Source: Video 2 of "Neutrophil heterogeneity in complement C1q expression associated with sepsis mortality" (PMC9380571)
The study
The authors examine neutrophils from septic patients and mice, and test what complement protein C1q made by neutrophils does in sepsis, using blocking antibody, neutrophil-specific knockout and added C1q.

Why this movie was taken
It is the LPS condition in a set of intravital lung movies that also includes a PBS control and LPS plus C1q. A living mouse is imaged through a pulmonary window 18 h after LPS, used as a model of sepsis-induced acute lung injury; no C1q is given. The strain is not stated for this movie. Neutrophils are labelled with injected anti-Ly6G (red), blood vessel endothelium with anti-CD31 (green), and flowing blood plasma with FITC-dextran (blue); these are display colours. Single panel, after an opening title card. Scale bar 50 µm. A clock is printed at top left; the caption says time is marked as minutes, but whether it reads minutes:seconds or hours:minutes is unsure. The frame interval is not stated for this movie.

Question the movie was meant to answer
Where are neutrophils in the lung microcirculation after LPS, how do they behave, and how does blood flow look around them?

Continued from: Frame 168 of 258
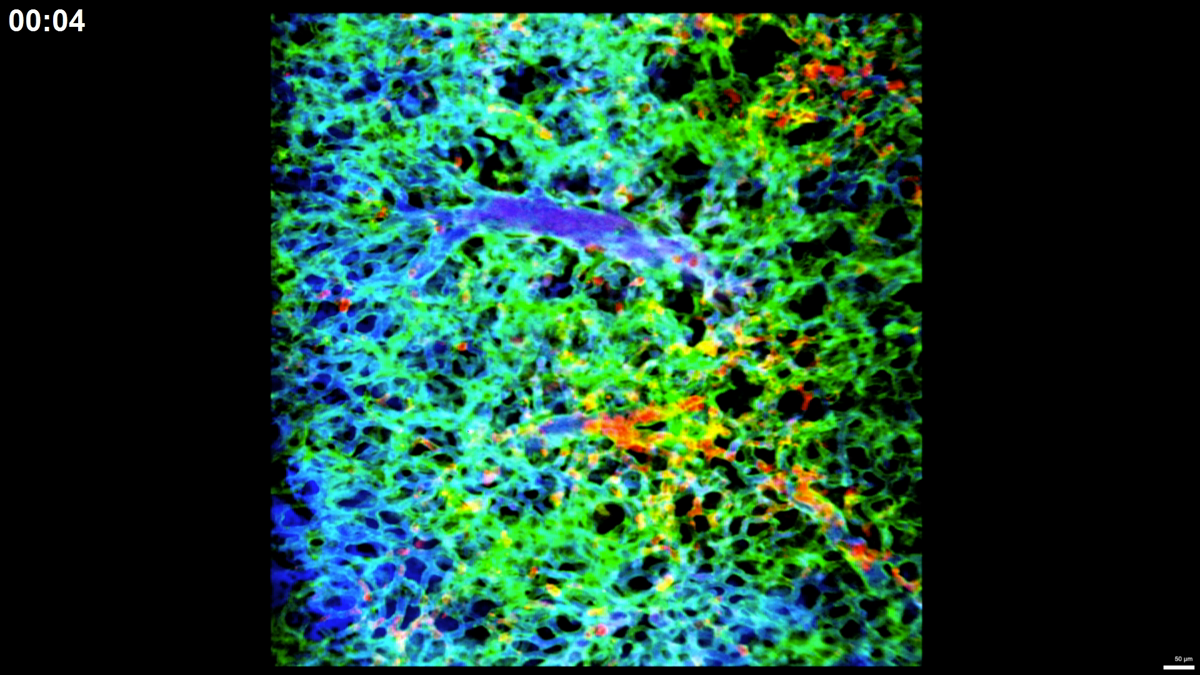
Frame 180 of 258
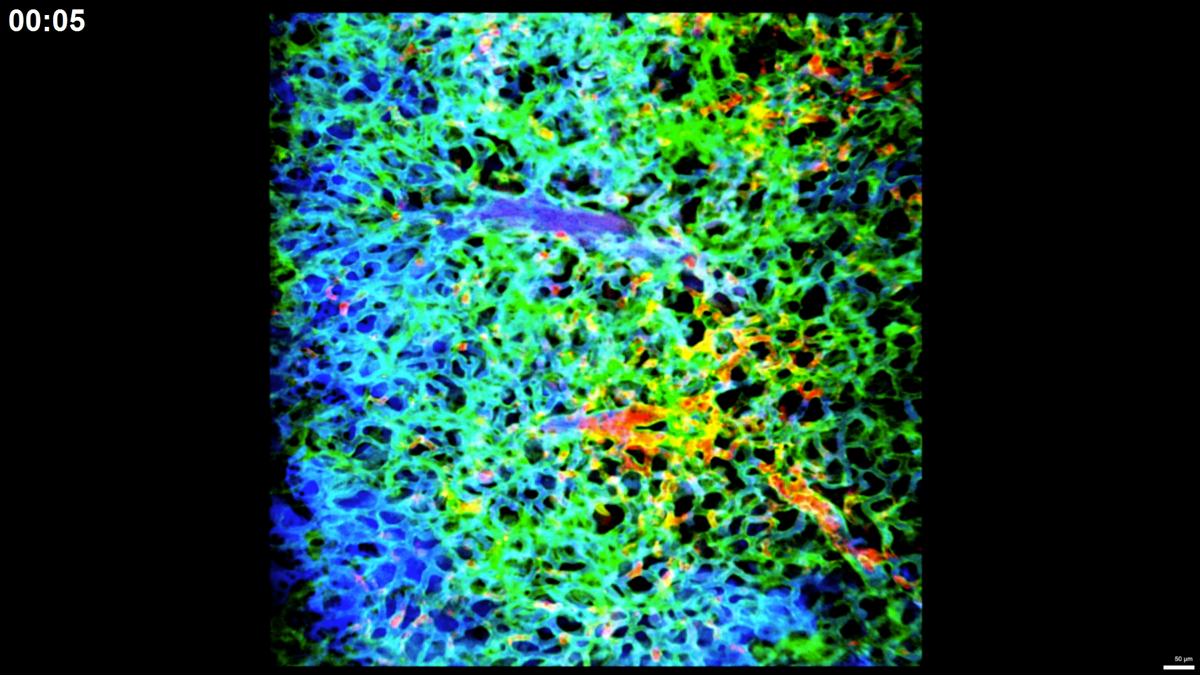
The neutrophil mass in the smaller vessel is now behaving more like a plug lodged at the fork. At 00:05 its trailing edge has stopped retreating, so the earlier shortening did not continue. Its border is less abrupt, with Ly6G and dextran overlapping at the rear, so plasma may percolate between loosely packed cells, or the two may simply overlap in depth.

A second mass is forming in the third vessel: Ly6G now covers about 60% of its lumen, and the dextran that occupied about half a step ago is down to roughly a third. Neutrophils are therefore displacing plasma in another vessel too wide to trap one cell, so accumulation is not confined to the fork. Capillaries above the fork also contain more Ly6G.

Dextran strengthens at the bed's periphery and now covers some air-space-like gaps there. This could mean diverted flow or leak through an injured barrier. However, the larger vessel's outline shrinks and capillary texture changes across the field, so a depth shift is at least as likely, and could also explain the gain above the fork. The upper neutrophil group is rearranged rather than clearly thinner.

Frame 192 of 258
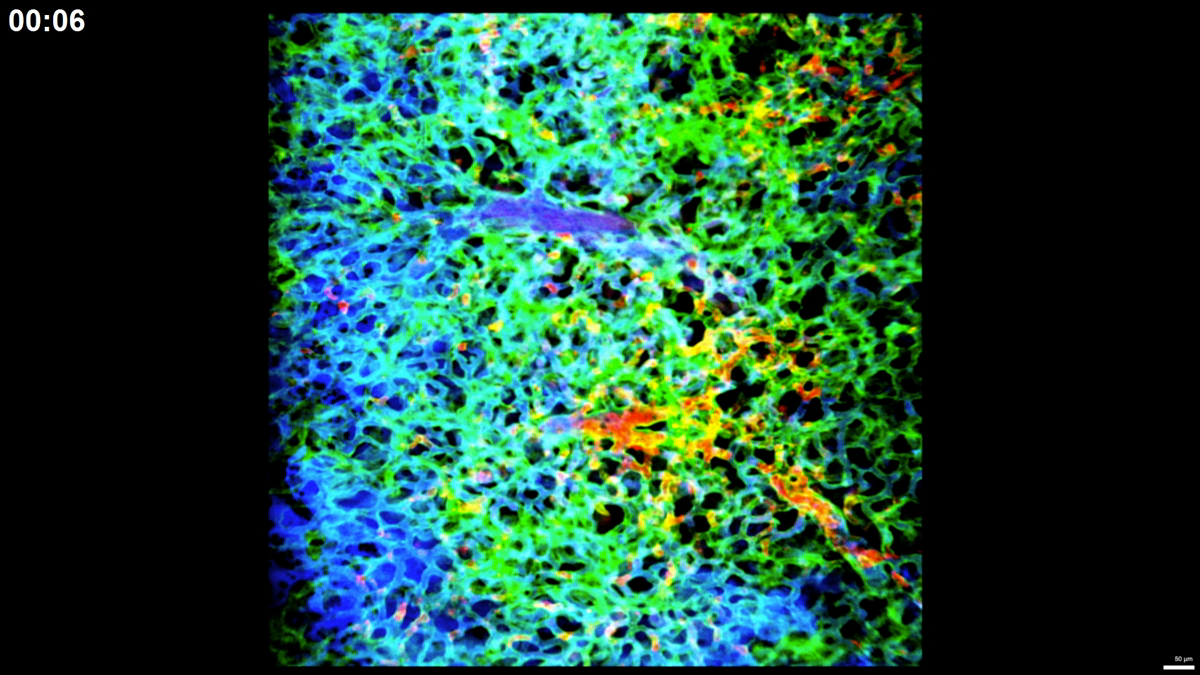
The neutrophil mass in the smaller vessel stays lodged at the fork through 00:06. Its trailing border barely moves for a second clock step, which favours a plug over steady passage. The dextran behind it grows fainter instead of advancing, so plasma is not visibly clearing a path through the cells. Capillaries above the mass stay as rich in Ly6G as one step earlier, so no clear exit of cells that way is seen.

In the third vessel, the neutrophils largely keep their places while the remaining dextran shrinks again, to about a fifth of the lumen. Neutrophils are being held there too, and plasma is still losing space to them. Single neutrophils in the dextran-rich capillaries also persist, so retention does not require loss of plasma filling. A few Ly6G-positive spots appear in capillaries between the two brighter wide vessels, probably newly delivered or refocused cells.

The larger vessel keeps its outline and dextran filling. Dextran over air-space-like gaps at the periphery does not clearly spread, giving no support for progressive leak.

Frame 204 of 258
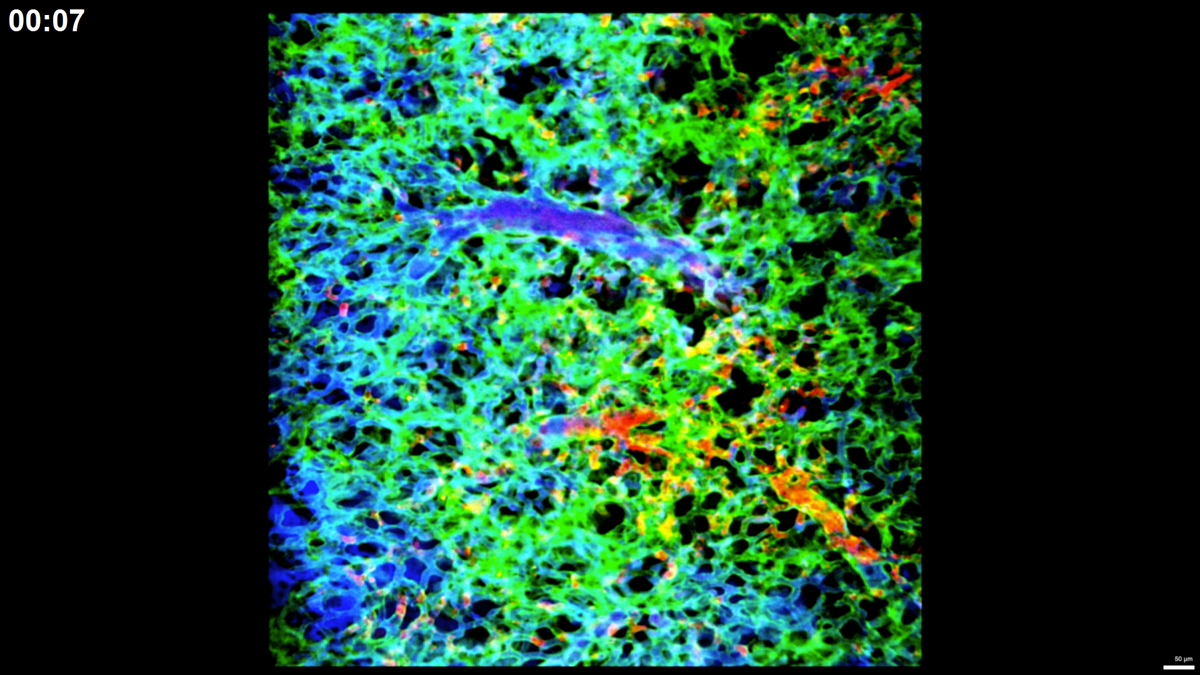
Neutrophils now pack the third vessel almost completely. At 00:07 Ly6G covers about 70% of a lumen that was mostly dextran-filled at the start, and dextran is down to about 5%, so this is a second plug beside the one at the fork. Adhesion between cells or to the wall is the likelier hold, since the vessel is some 40 µm wide.

The mass in the smaller vessel remains lodged at the fork, but its rear is thinning. Its densest part now begins about 20–40 µm nearer the fork, leaving a zone where Ly6G and dextran mix and clear dextran behind it. Cells may be packing forward or leaving the rear while plasma seeps in, so this is probably a leaky plug rather than a sealed one.

The capillaries above and beside the fork hold less Ly6G, but the wide vessels are more distinct and capillary texture changes across the field, so the focal plane has probably shifted. The fainter dextran behind the plug at 00:06 was therefore weak evidence against plasma entry. Dextran also recedes from the lower peripheral gaps, arguing against accumulating leak there.

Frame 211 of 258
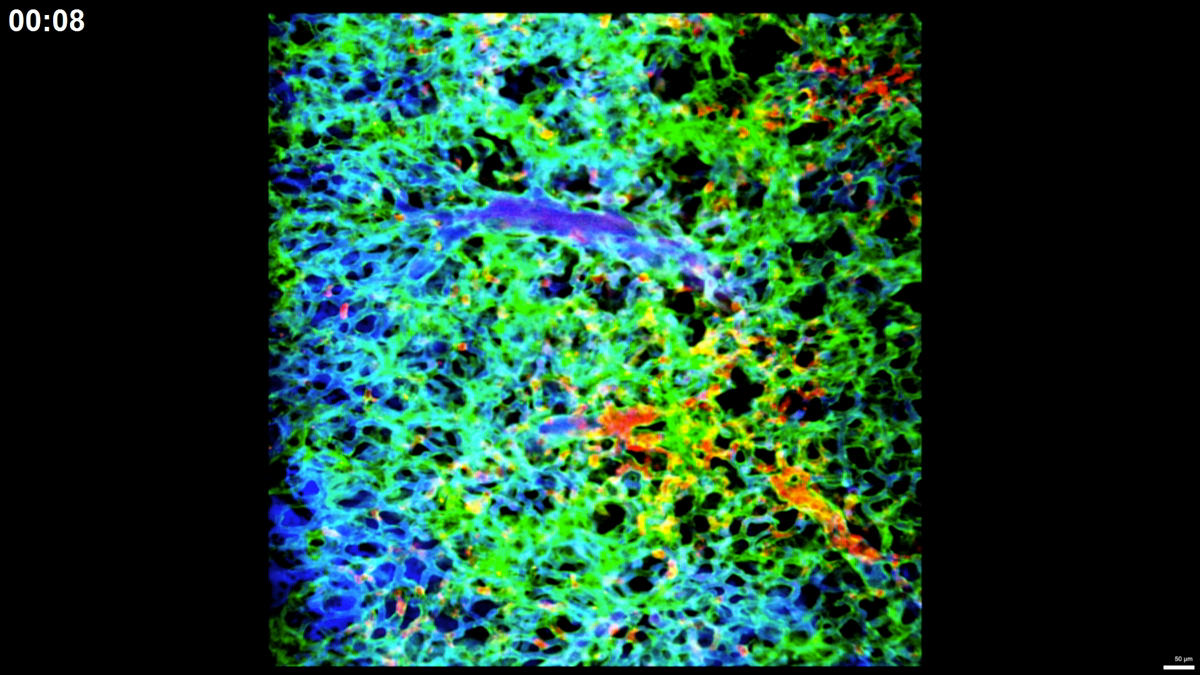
The plug at the fork now looks like a compact core with a clearing tail. By 00:08 the densest Ly6G mass still sits at the vessel's end, but the zone behind it where Ly6G and dextran mixed has shortened by roughly 20–30 µm, and clearer dextran fills that stretch. The core's rear edge has not retreated further and the core looks slightly bulkier, so the loose rear neutrophils have probably packed onto it, with plasma following. Some may instead have slipped into side branches: the capillaries between the fork and the larger vessel's narrowing end hold more Ly6G than before. No cell can be traced along either route.

The second plug also holds: the third vessel stays packed with neutrophils and regains no dextran. Several single capillary neutrophils also hold their places, while an elongated Ly6G streak in the upper neutrophil-rich region gives way to scattered spots, suggesting movement or regrouping there.

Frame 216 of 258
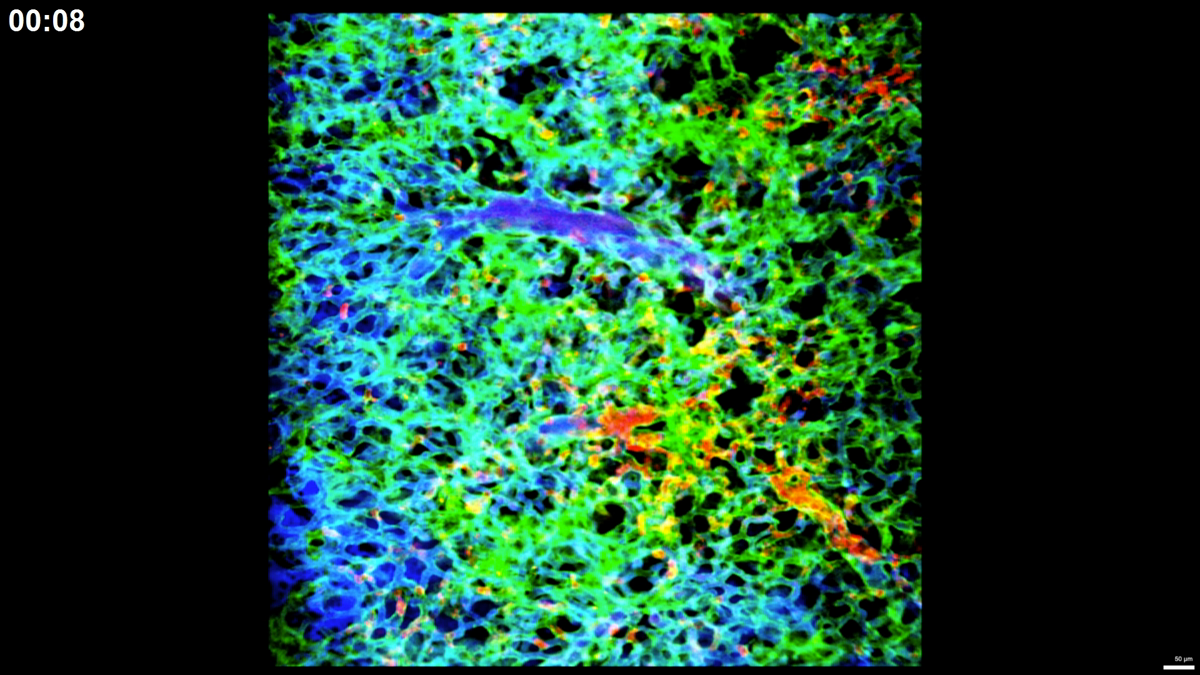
The lung adds no new behaviour here: the clock stays at 00:08 and the two neutrophil plugs, the dextran behind the fork and the capillary neutrophils are all unchanged. This is the same time point held on screen, so it does not lengthen the time either plug is known to have lasted.

The held view shows how the two plugs relate. No continuous vessel joins the fork to the packed third vessel; between them lies roughly 200 µm of CD31-lined capillary mesh with scattered Ly6G. A connecting vessel may dip out of focus, or the two may be linked only through capillaries, as an arteriole and venule would be, or belong to separate paths. Neutrophils squeezing from one into the other is therefore only a guess. The third vessel lost its dextran as neutrophils filled it, so its own packed cells, rather than the plug at the fork, are the nearest explanation for that loss.

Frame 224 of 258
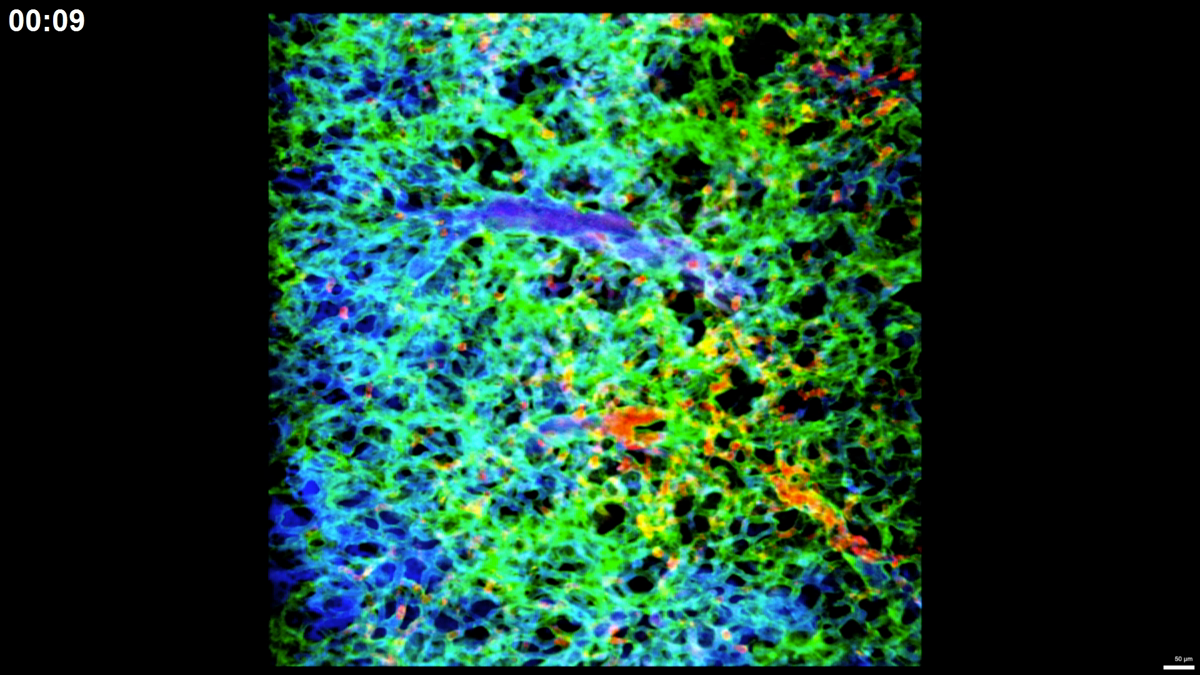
The neutrophil plug holds at the fork through 00:09, with its dense rear edge essentially fixed for another clock step, so the forward packing seen earlier has slowed or stopped. Ly6G signal fills the two short prongs around the fork more evenly, suggesting that cells are settling into the branch mouths, but the prongs lengthen by little more than a cell width at most. Dextran still reaches the plug's rear without visibly penetrating the core.

The plug in the third vessel looks a little thinner, but dextran does not return to its lumen, so plasma has not broken through there. The upper neutrophil-rich group is sparser, while Ly6G spots gain prominence in capillaries above the fork plug's rear. Some neutrophils may be detaching or being redistributed by flow, but capillary texture also shifts, so changing depth could explain part of this. Several single capillary neutrophils stay in place beside dextran-filled segments, again showing that cells can be retained without complete loss of plasma there.

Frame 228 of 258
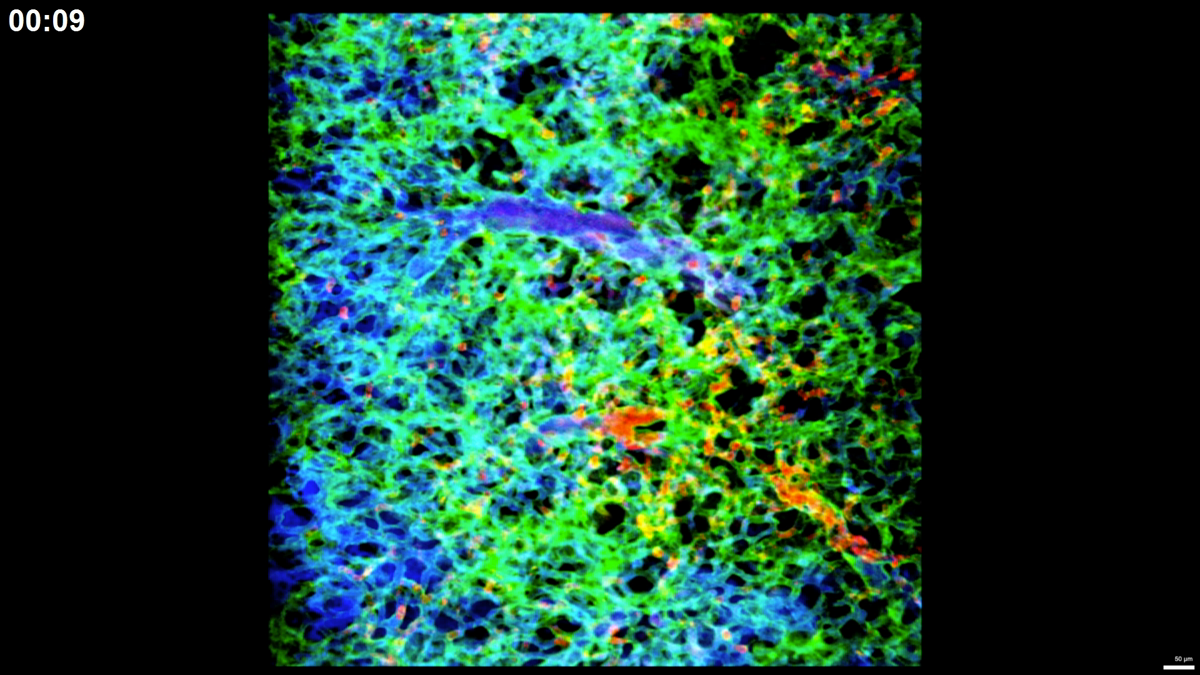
The lung shows no new behaviour here: the clock stays at 00:09, and the neutrophil plugs, the dextran behind the fork and the capillary neutrophils are all unchanged. This is the same time point held on screen, so it adds nothing to the evidence for arrest or obstruction.

The held view helps set the limits on what the plug shows. Ly6G-positive material has occupied the fork from 00:03 to 00:09, but individual cells cannot be resolved within it, so a lasting plug does not prove that the same neutrophils stay; some could leave through the branches while others join. Duration matters too. In other lung studies, single neutrophils take from about 2 seconds to 20 minutes to cross the capillary bed (PMC8089477). Six minutes in a vessel several cells wide would therefore suggest adhesion or jamming, whereas six seconds could be only a brief hold-up.

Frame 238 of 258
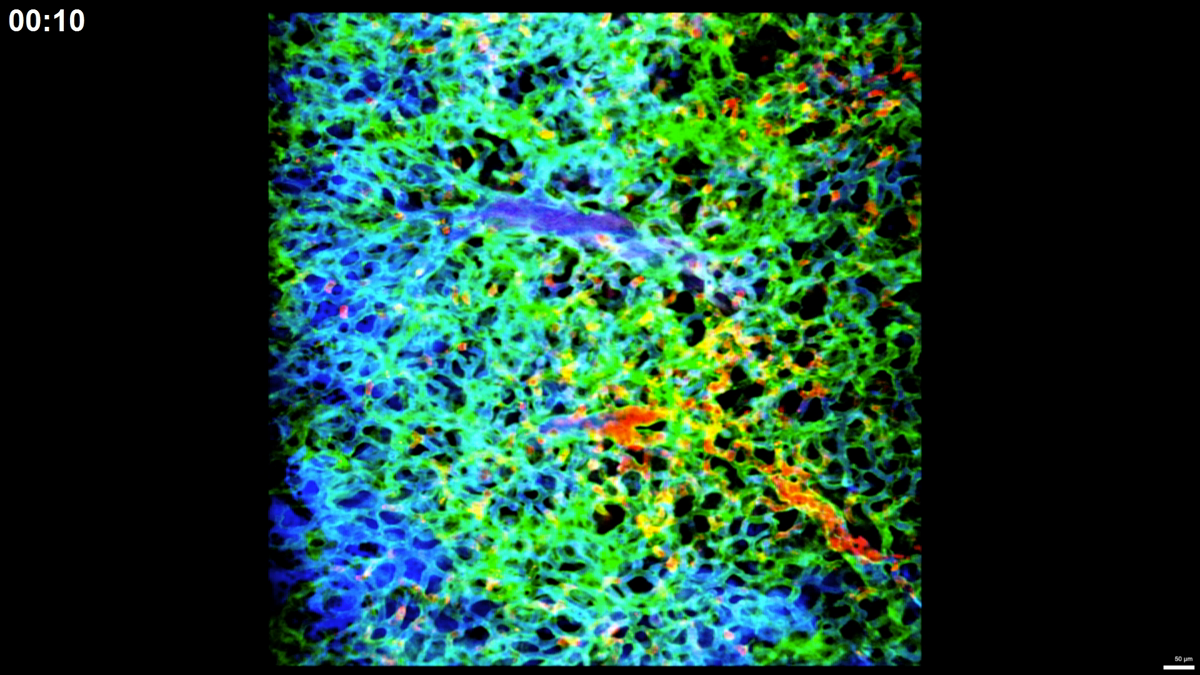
The neutrophil plug remains at the fork through 00:10, its rear edge within about a cell width of its 00:09 position, so the stalled state continues. Its tail now mixes Ly6G with dextran slightly farther back, and the lower prong looks weaker than the upper. A few cells may be loosening or rearranging, but no clear plasma channel opens through the core.

The plug in the third vessel again looks broad and nearly continuous, so its slight thinning at 00:09 was probably a change of depth rather than neutrophils detaching. The capillary mesh is also crisper and the larger vessel's narrowing end less complete, as a focal shift or altered lung inflation would produce. Dextran over the peripheral air-space-like gaps strengthens along with this, as it did at 00:05, so it remains poor evidence of leak.

Several single neutrophils in dextran-rich capillaries keep their exact positions relative to neighbouring air spaces despite the shift, which supports retention of those cells.

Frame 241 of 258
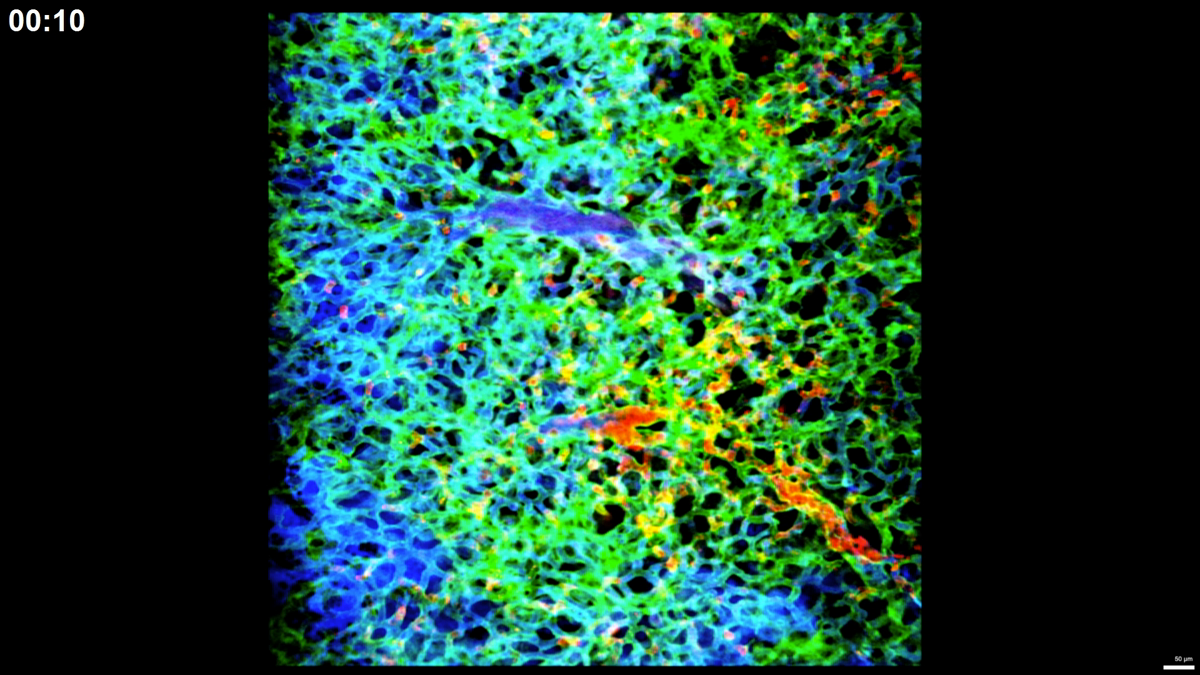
The lung shows no new behaviour here. The clock stays at 00:10, and the neutrophil plug, the dextran beside it and the single capillary neutrophils are all unchanged, so this is the same time point held on screen and adds no evidence for arrest.

The held view prompts one correction: I have called the dextran side of the plug its "rear", but the flow direction was never seen. If blood runs toward the fork, the vessel is probably an arteriole and neutrophils are jamming where it divides. If blood runs away from the fork, it is a venule. The mass that appeared at 00:03 could then be neutrophils released from the capillary bed, and its later shortening could be cells washed off downstream rather than packed forward. In either case a core of Ly6G-positive material has stayed at the fork, but the effect on capillary perfusion would differ: reduced inflow for an arteriole, hindered drainage for a venule.

